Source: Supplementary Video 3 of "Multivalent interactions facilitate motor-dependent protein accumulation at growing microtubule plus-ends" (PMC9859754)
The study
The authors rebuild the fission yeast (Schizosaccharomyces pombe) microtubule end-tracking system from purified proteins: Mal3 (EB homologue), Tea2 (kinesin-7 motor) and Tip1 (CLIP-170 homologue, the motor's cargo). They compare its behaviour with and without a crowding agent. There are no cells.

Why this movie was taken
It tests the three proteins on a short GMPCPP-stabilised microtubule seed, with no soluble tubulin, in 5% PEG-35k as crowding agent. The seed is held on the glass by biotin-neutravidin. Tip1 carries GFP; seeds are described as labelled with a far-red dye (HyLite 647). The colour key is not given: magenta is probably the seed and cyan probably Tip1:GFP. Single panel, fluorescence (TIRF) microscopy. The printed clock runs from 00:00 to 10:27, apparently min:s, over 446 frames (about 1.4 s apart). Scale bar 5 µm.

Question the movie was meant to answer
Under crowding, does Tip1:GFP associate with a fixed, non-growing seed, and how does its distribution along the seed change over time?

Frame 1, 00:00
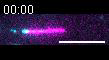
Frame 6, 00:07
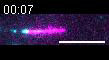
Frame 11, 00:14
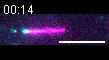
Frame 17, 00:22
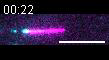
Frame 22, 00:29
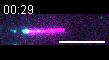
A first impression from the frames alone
The cluster's apparent late slowdown may be constant supply filling a three-dimensional body. The notes read the slower widening as loss catching up with supply. The noted widths are 0.5 µm at 00:00, 0.8 at 02:29, 0.9 at 04:06, just over 1 at 05:36, about 1.1 by 07:29, 1.2 at 09:26 and 1.25 at 10:27. The cube of the width rises almost linearly with time: about 0.13, 0.51, 0.73, 1.16, 1.33, 1.73 and 1.95. The gain per second varies by only about a quarter. Width itself, or its square, bends downward. If the body is roughly spherical with constant density, Tip1 is added at a nearly constant rate for ten minutes. That is expected when a lattice of fixed length sets the supply. Uptake limited by the growing surface would make width rise linearly, and diffusion-limited capture from solution would make the square of width rise linearly. So the slowing need not mean an approach to steady state. Cautions: the early widths are near the resolution limit, the centre clips, and the signal rise in the notes (roughly two to two and a half fold) is far smaller than the cube predicts. That is possible with clipping and TIRF depth, but unproven.

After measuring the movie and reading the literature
Tip droplet keeps growing; constant-volume-rate law not confirmed
One protein droplet at the end of a fixed microtubule grew for ten minutes while motors kept bringing protein to it, but its measured size did not follow the curve expected if its volume grew at a constant rate, and this clipped movie cannot settle why.

In purified fission yeast proteins with a crowding agent, one Tip1 droplet sits at the plus-end of a fixed microtubule seed and enlarges for ten minutes. The first reader argued that the cube of its width rises linearly, as a ball filled at a constant rate would, so visible slowing need not mean loss is catching up.

The central test went against that reading. Measured throughout the movie, 10 of 11 threshold curves have a best exponent of 2.0 or less; one, at 2.87, would allow a cube. The cube gains faster late than early in all 11. Synthetic spheres of constant density filled at a constant rate, then blurred, clipped and given the measured background rise, returned exponents of 2.25 or more in all 13 set-ups printed. Square and linear laws could both yield the observed values. These are crude models, so the cube law is disfavoured rather than excluded, and no other law is established.

The growth itself is seen. Width about doubles at the thresholds used, saturated pixels rise from 17 to 99, and a brightening spot of fixed size does not mimic the curves. Whether it is levelling off is less clean. Threshold sizes, the unclipped halo and the upper half of the droplet keep rising, but the full box slows by 13% and a poorly fitting Gaussian core width stays flat after about five minutes.

The seed gives a separate view of supply. Tip1 packets move toward the droplet in 6 of 6 time blocks at 0.05-0.08 µm/s, with no such signal in background controls, and lattice Tip1 changes by 11+-9% over ten minutes. Signal times speed is about 40% low in the first block, where speed is weakly measured, and roughly steady in the next five. Delivery therefore continues without an obvious decline. That this product measures delivery, that Tip1 is retained, and that solution uptake is minor are untested.

The paper already reports that such droplets grow through continuous Tea2-driven transport, and its review file says condensates stay roughly spherical. Fig. 1i is a still, Fig. 6 models occupancy, and no growth curve was found. The antenna idea is known for Kip2. In Video 2, 3 of 3 tip droplets enlarge and one fused droplet does not; Video 4 sheds its droplets.

What remains is one movie of reported growth, with continued traffic and an unresolved law. Unclipped volumes on seeds of different lengths would decide it.

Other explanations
1. Approach to steady state. For: Gaussian core width flat after frame 208; full box slope 13% lower late. Against: 11 of 11 threshold curves have a late/early cube slope above 1; halo and upper-half box slopes do not fall. About 15%.
2. Uptake from solution (surface-limited, width linear; or diffusion-limited, square linear). For: n=1.5-2.0 is what square-law spheres gave in several set-ups and linear-law spheres in the thinnest TIRF ones. Against: optics give overlapping n for these two laws; packets visibly enter. Not excluded as a contributor; about 25% as the main route.
3. Rising supply (volume accelerating). For: cube accelerates; first-block proxy low. Against: five later blocks show no rise. About 15%.
4. Display artefact: fixed-size spot brightening. Synthetic spots gave n=3.8-7.0 in all 9 cases (two thresholds each), above all 11 observed values. About 5%.
5. Ostwald ripening or fusion. For: left deposit fades 2917 to about 1400. Against: shed dots in Video 4 also fade, so bleaching may suffice; no fusion seen. About 5%.
6. Drift or focus. Seed moves 0.9 px down, right end 1.9 px right; the left deposit moves about 1 px each way. Seed width does not broaden. Cannot explain growth.
Rivals overlap; figures are not exclusive.

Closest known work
PMC9859754 (source; opened): nearest. Same droplet, same growth, same attribution to continuous transport. Left over: the growth kinetics, and the steadiness of lattice traffic in this one movie.
PMC4758950 (opened, passages): Kip2; the lattice acts as an antenna, so longer microtubules deliver more motors to the end. Same supply logic; readout is microtubule growth, not condensate volume.
PMC9859758 (opened, passages): Kar9/Bim1/Bik1 condensates at microtubule ends; no motor-fed growth law in passages read.
PMC11782662 (opened, passages): Bik1 droplets merge over time; no motor-fed growth in passages read.

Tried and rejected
Clip-aware Gaussian fits: poor, background at its bound; reported because they go against continued widening, not used for the law. The same fit on synthetic cube-law spheres mostly keeps widening, but only slightly late on in thin TIRF. Direct TIRF-sphere fits: growth laws fit about equally and parameters hit bounds. Subtracted widths at 240: unusable. Bleach correction from shed dots: they overlap, no usable rate. First synthetic test lacked the background rise; repeated with it, summary lines cut off, so only the 13 complete printed set-ups are counted. Video 2 as a repeat: clipped, lattices of changing length.

